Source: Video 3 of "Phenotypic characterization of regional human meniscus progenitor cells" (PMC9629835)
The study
The authors isolate cells from the inner avascular and outer vascular zones of human lateral meniscus and from articular cartilage of the same donors, and compare mixed populations with cells selected by 20 min adhesion to fibronectin.

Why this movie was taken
It is the representative example for PVas, fibronectin-selected cells from the vascular zone (donor 3, 60-year-old woman, knee replacement). Cells were seeded at 100 cells/cm2 in six-well plates and grown for 3 days before imaging on a Cell-IQ phase contrast system. There is no fluorescent marker. One panel follows one colony. The methods state one image every 30 min for 48 h; no clock or scale bar is visible in the frames supplied, and how the video frames map to those time points is unsure. Rectangular blocks of differing background brightness are probably image tiling, not biology.

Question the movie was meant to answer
How do cell number, cell shape and colony extent behave over time in this colony?

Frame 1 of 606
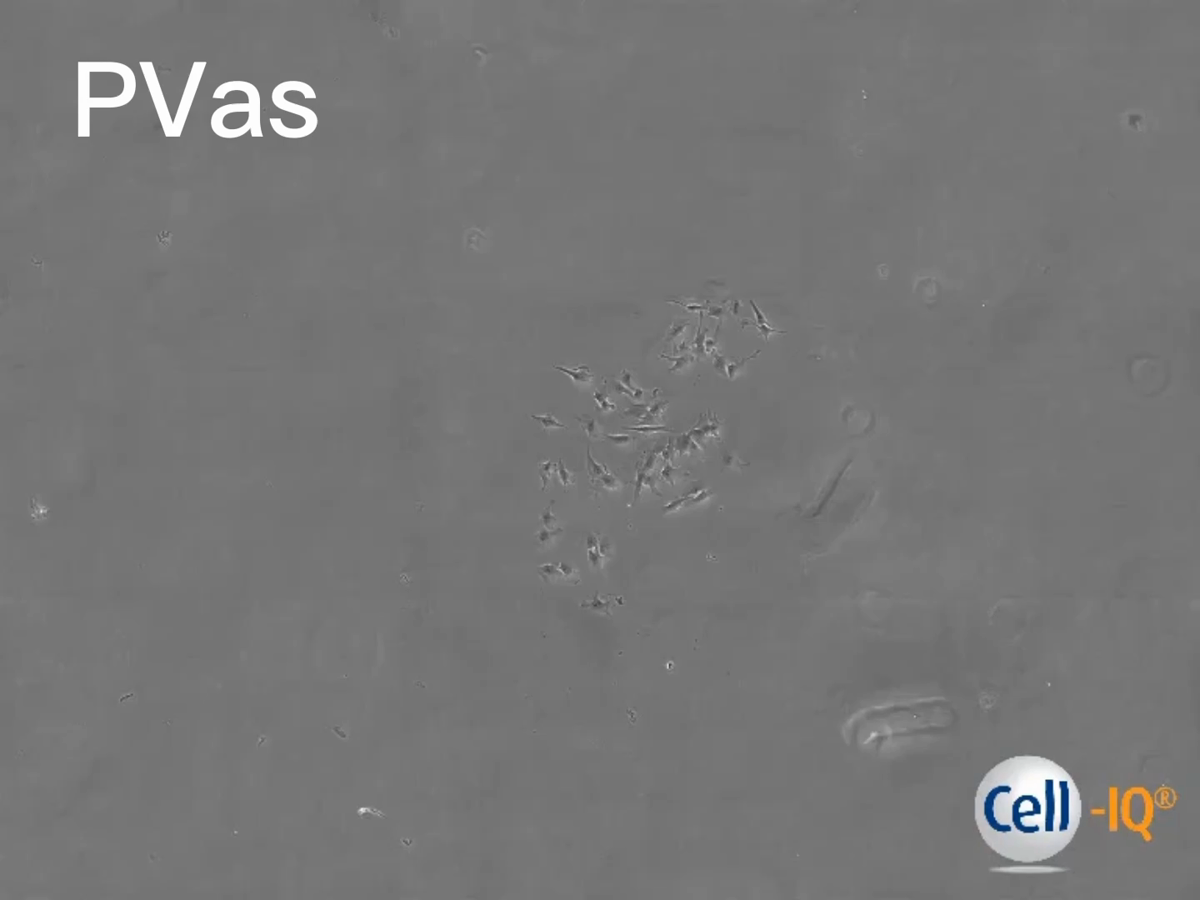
These are fibronectin-selected cells from the vascular outer zone of a human meniscus. Selection by 20 minutes' adhesion favours cells that bind fibronectin quickly; in human articular cartilage the same assay yields clonal progenitors that nearly all carry α5 integrin (PMC2954799), so α5β1 is the likely receptor here too. On plastic, such cells typically pull themselves along by actin-driven protrusion, adhesion and rear retraction, and round up briefly to divide. Seeded sparsely, a proliferative founder can generate a colony while its descendants crawl apart, so the movie tests how division and migration together set cell number, cell shape and colony extent.

After three days in culture, the cells already form a loose colony of roughly 50, surrounded by mostly empty substrate. If one founder produced them all, that would require more than five doublings; several founders, or cells gathering together, remain possible. Most cells are attached and small, either spindle-shaped or angular with short processes, suggesting a polarised, probably motile state. They crowd together in the centre and in a neighbouring cluster, but stand singly or in close pairs along the edge. Those pairs may be recent sisters, though no division can be read from one frame. The colony is far from confluent, leaving its cells free to spread outward.

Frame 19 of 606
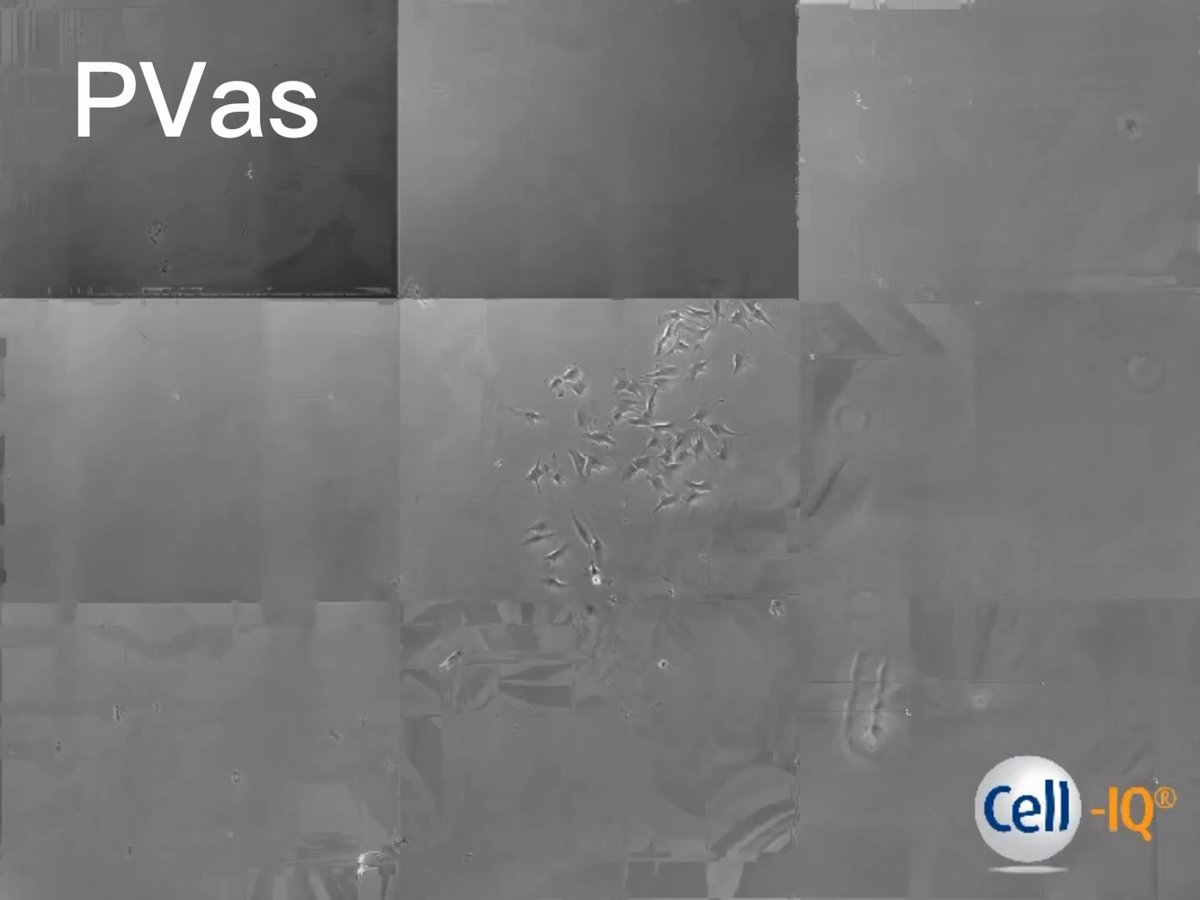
The colony is proliferating while its cells rearrange within almost the same territory. Several cells round up in turn, at the outer edge of the main group, beside the upper cluster and among the lower cells. The clearest case is the edge cell, which becomes compact and refractile, then elongates, and is followed by flattened cells clustered at the same spot. That sequence fits mitosis: rounding as adhesions loosen and cortical tension rises, then daughters respreading. The round cell still present among the lower cells has not resolved, so detachment or death remains possible there.

Attached cells meanwhile shift and change orientation, and some now lie between the central and upper groups, narrowing the gap between them. The lower cells appear more elongated, probably polarised for crawling. Cell number probably rises modestly, though a tile seam obscures the upper margin. The outer extent barely grows, so division and local movement so far fill in the colony more than they widen it.

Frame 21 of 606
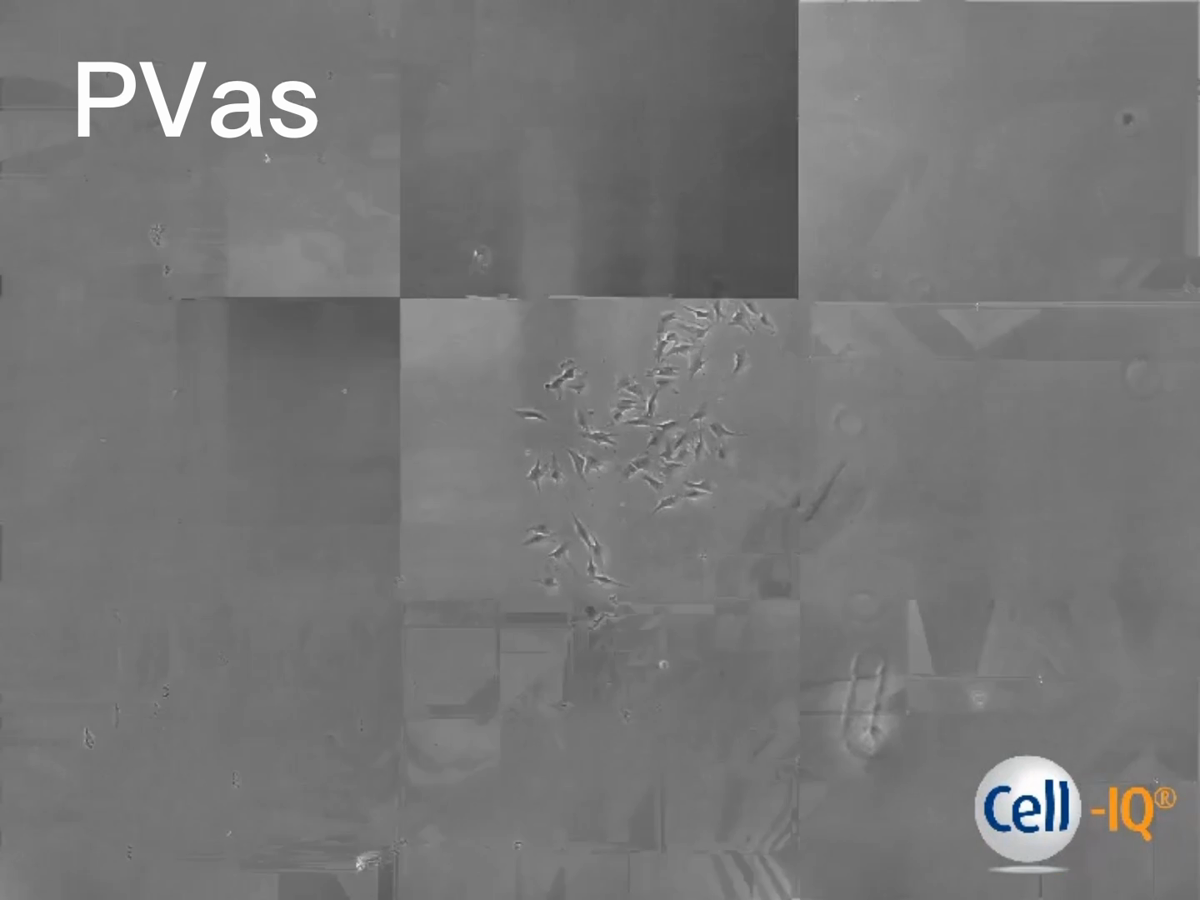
The round cell left unresolved among the lower cells has now divided: where one spindle rounded up, two flattened bodies with fine processes lie one beside the other and point in different directions. This makes detachment or death unlikely and fits exit from mitosis, when cortical tension falls and integrin adhesions re-form so that daughters respread. The cell was still a spindle shortly before the last note, so rounding, division and respreading together took only about six frames.

The lone cell on the outer flank has gone from a compact body with a trailing process to a smooth spindle with almost no net displacement. It is probably repolarising, redistributing its protrusions and adhesions before it moves. Cells in the small upper cluster also change shape but stay together.

Cells just below the lower group are clearer, but they lie on a tile seam, so this is weak evidence of outward migration. Overall, colony extent is essentially unchanged and any gain in number is small: cell shape is changing faster than territory.

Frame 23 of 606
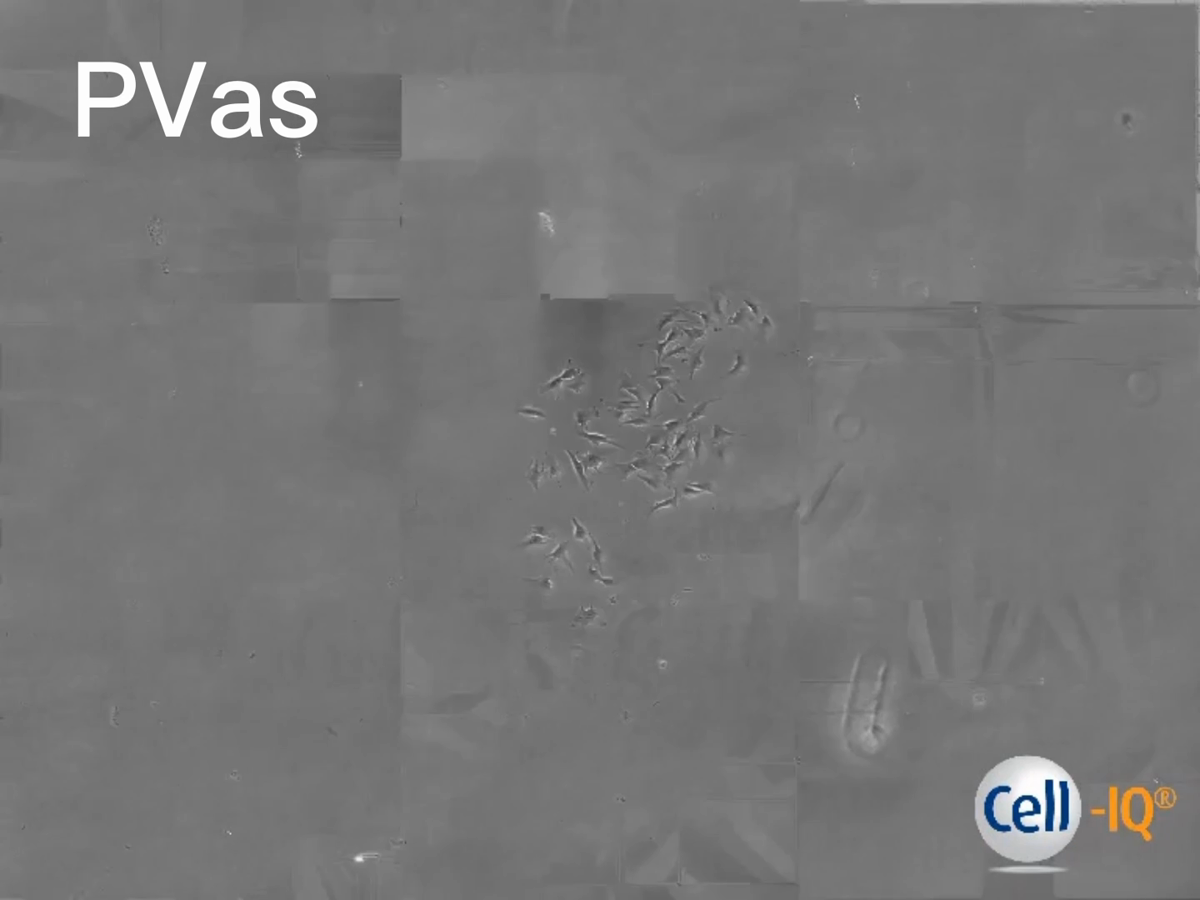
The cells keep remodelling their shape while holding nearly the same territory, as expected when protrusion and retraction largely balance and few cells move persistently. Between the central mass and the left-hand cells, one cell has drawn out into a longer spindle with a tapered process toward the centre, probably an actin-driven extension stabilised by new adhesions. In the lower group, one of two neighbouring long spindles has shortened into a compact body while the other stays stretched; this may be ordinary contraction of a crawling cell or the first step of mitotic rounding. The darkest cell of the small upper cluster has also elongated, and the lone flank cell remains a spindle with little displacement.

No refractile round cell is visible, so no new mitosis is clearly under way. The two daughters in the lower group remain attached as separate cells, so that small gain in number holds. The upper margin is less obscured by the seam and reveals no large hidden group. The cells below the lower group persist, making them more likely real, but they have not advanced outward.

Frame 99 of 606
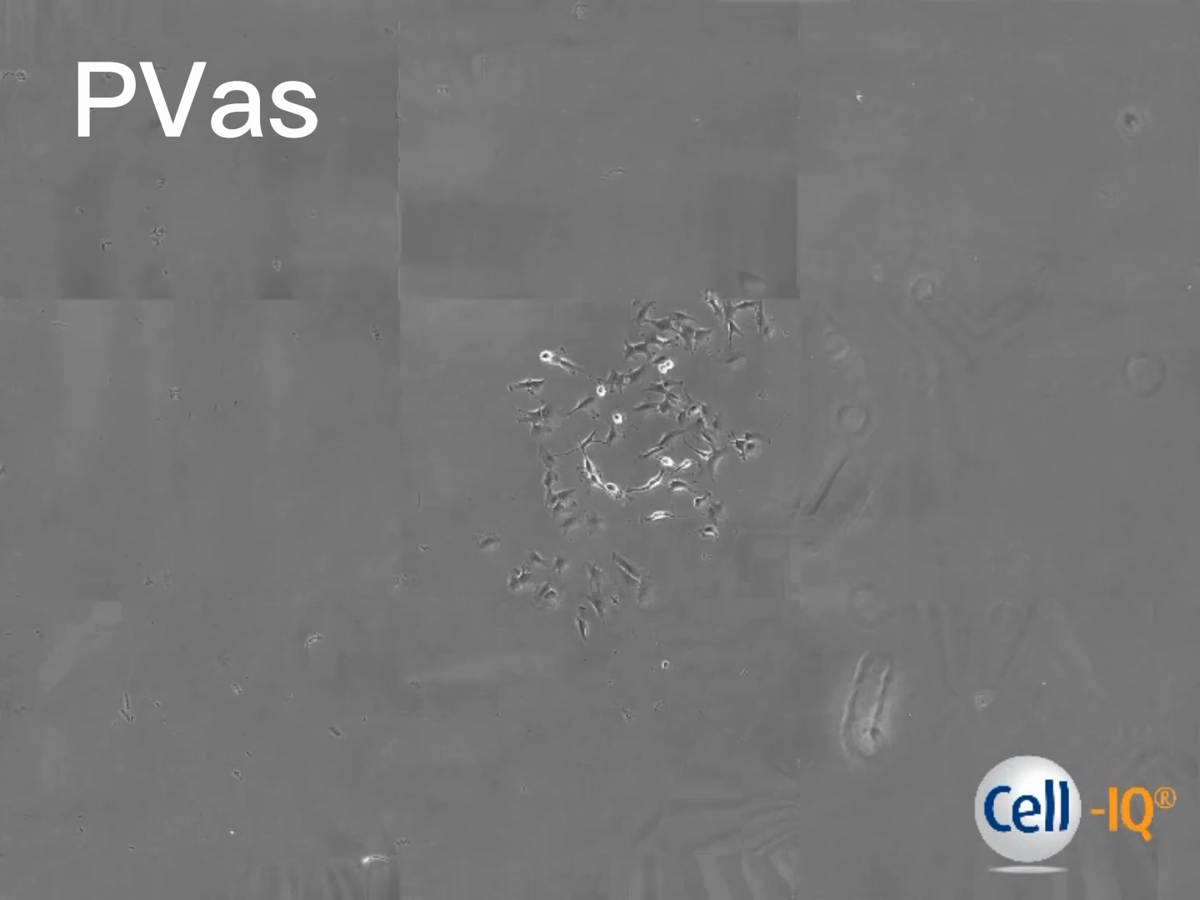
The colony has entered a more active phase of division, adding cells faster than it gains territory. Rounded, refractile cells appear first in the lower group and centre, then on the right flank, and later in several places at once. In the lower group, rounding is followed by more flattened cells at the same site, the best evidence here that divisions are completed. About half a dozen cells are now round, and one tight doublet below the upper group is probably a pair of separating sisters. Such clustering may reflect related cells with similar cycle timing, although sharper focus also exaggerates the bright rims, and some round cells could be detaching.

The cells also redistribute: the centre has thinned into a clearing lined by elongated cells, and cells now extend from the left side toward the lower group. Contact-guided repulsion could open such a space, but random crawling could too. The lower group has broadened slightly, while the overall outline expands little.

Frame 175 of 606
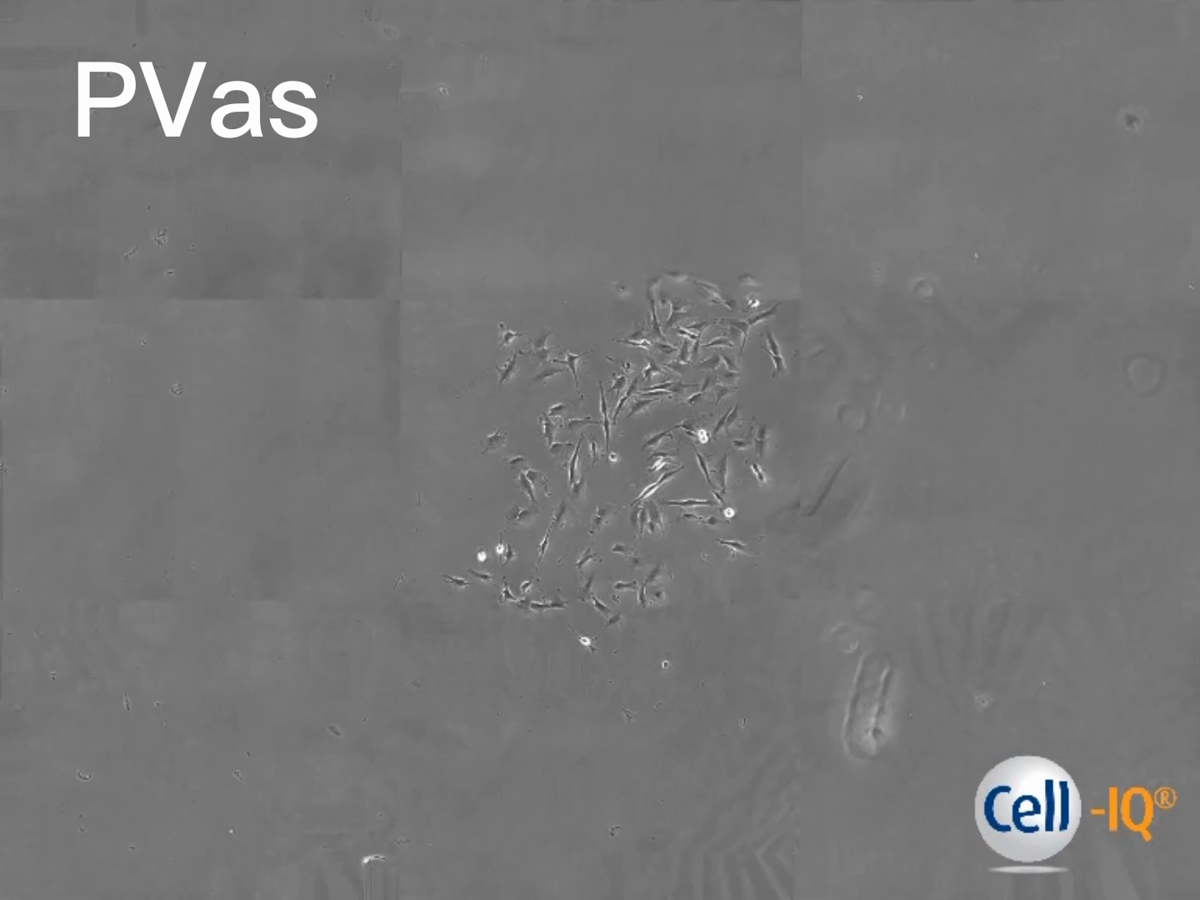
The colony keeps dividing while it becomes one more continuous, wider sheet of separate cells. Rounding is no longer mainly central: it spreads through the lower centre and into the cluster below, peaks with several round cells at once, and reaches the lower flank. Most earlier round cells have given way to flattened ones, and a tight doublet in the right-centre is probably a pair of sisters. Cell number rises, probably to around 100, though overlap prevents a firm count. The round cells at the edge remain unresolved.

The cells below the main group, earlier only tentatively accepted, are clearly real: they round, multiply and now bridge toward it. Extent grows by roughly a third, about as fast as number, most clearly at this lower flank, where cells crawl onto free substrate. Cells at the upper margin cross into a tile that is still out of focus, so they are under-represented.

Many cells are now longer spindles, probably through stronger polarisation and alignment with neighbours. Some cross the former central clearing, so that space was transient, which favours ongoing crawling over lasting repulsion.

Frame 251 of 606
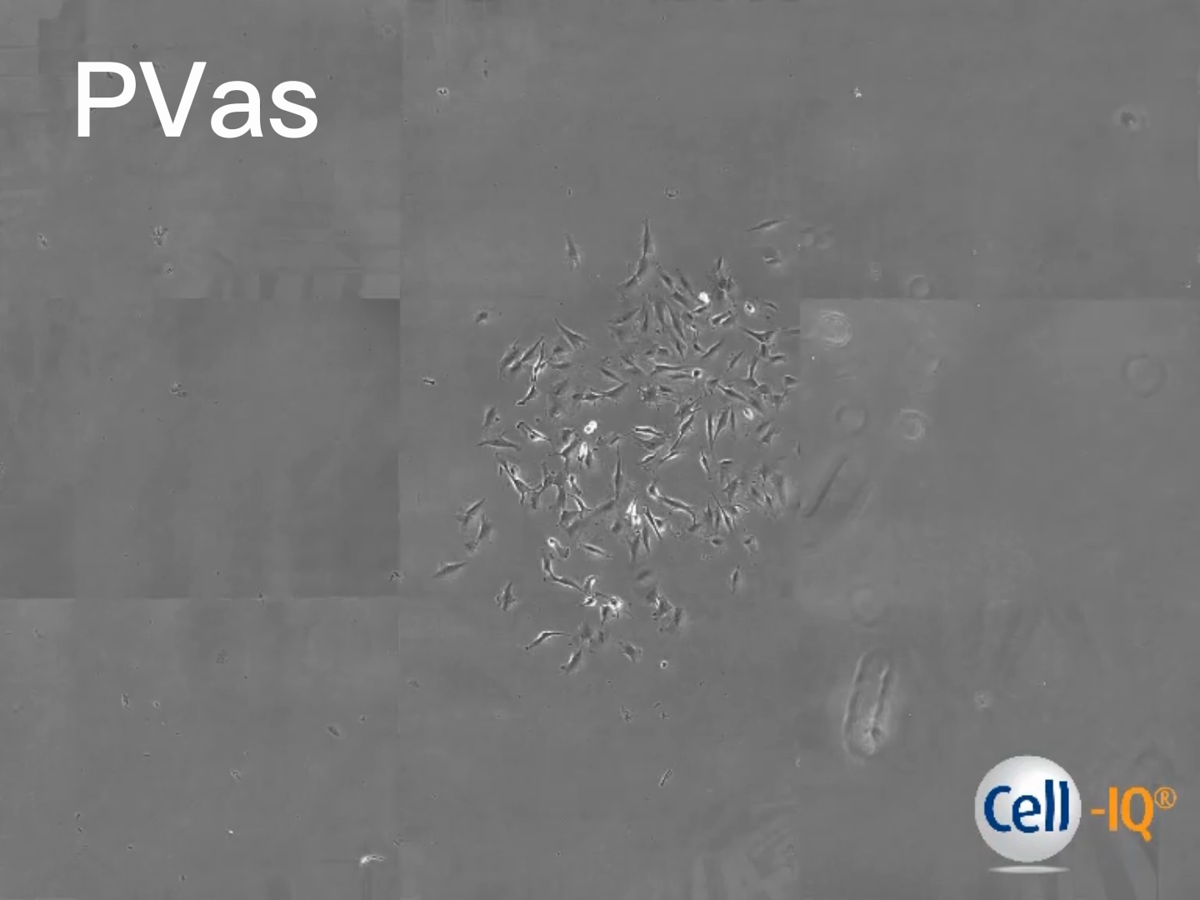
The colony keeps proliferating, and its cells now spread onto free substrate on several sides rather than mainly at the lower flank. Rounding recurs at the upper margin, left edge, centre and lower group, with doublets on the right and later in the centre-left that are probably separating sisters. This scattered timing weakens my suggestion that nearby relatives divide in step; the cycles look largely asynchronous. The paired round cells unresolved on the lower-left flank soon give way to flattened cells, favouring mitosis over detachment. Cell number rises, probably to 130–150, with no obvious loss.

At the upper margin, polarised spindles leave the group singly, the clearest outward migration so far. The tile there came into focus early in this interval, so some of the apparent gain is visibility, but the spindles then travel farther while already sharp. Extent grows by about a quarter, much as number does, so density hardly changes, and the lower cells now nearly join the main group. Cells remain a mix of spindles and angular forms, without shared alignment, so crowding probably does not yet constrain division or shape. The right-hand limit is uncertain because the neighbouring tile is poorly focused.

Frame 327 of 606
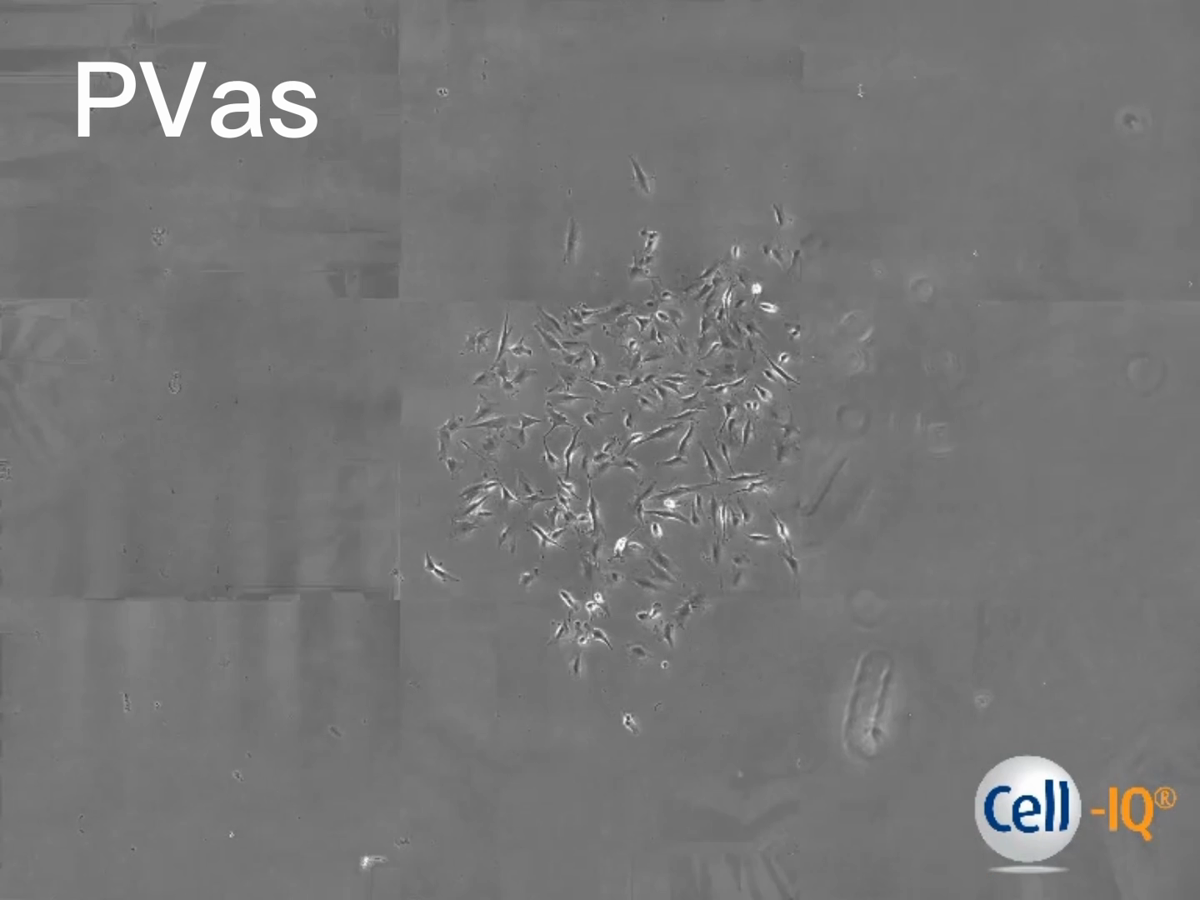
The colony keeps gaining cells while its front moves onto free substrate, most clearly along the left side. There, a compact doublet and later a round cell on the upper-left flank give way to spread cells, fitting mitosis followed by respreading and dispersal of daughters. Cell number probably reaches 170–200, with no obvious loss, though overlap limits the count. Several lower cells round up together late in the interval and are followed by a crowd of small cells and tight pairs, probably new daughters. The refractile patch in the lower centre recurs throughout; successive divisions are likely, but some weakly attached cells cannot be excluded.

Extent grows partly through scouts: one spindle lies well beyond the upper margin, and a compact cell has left the lower group. The interior fills more evenly, with short runs of parallel spindles but no colony-wide orientation. Neighbours probably steer one another locally, while remaining gaps still permit movement and division.

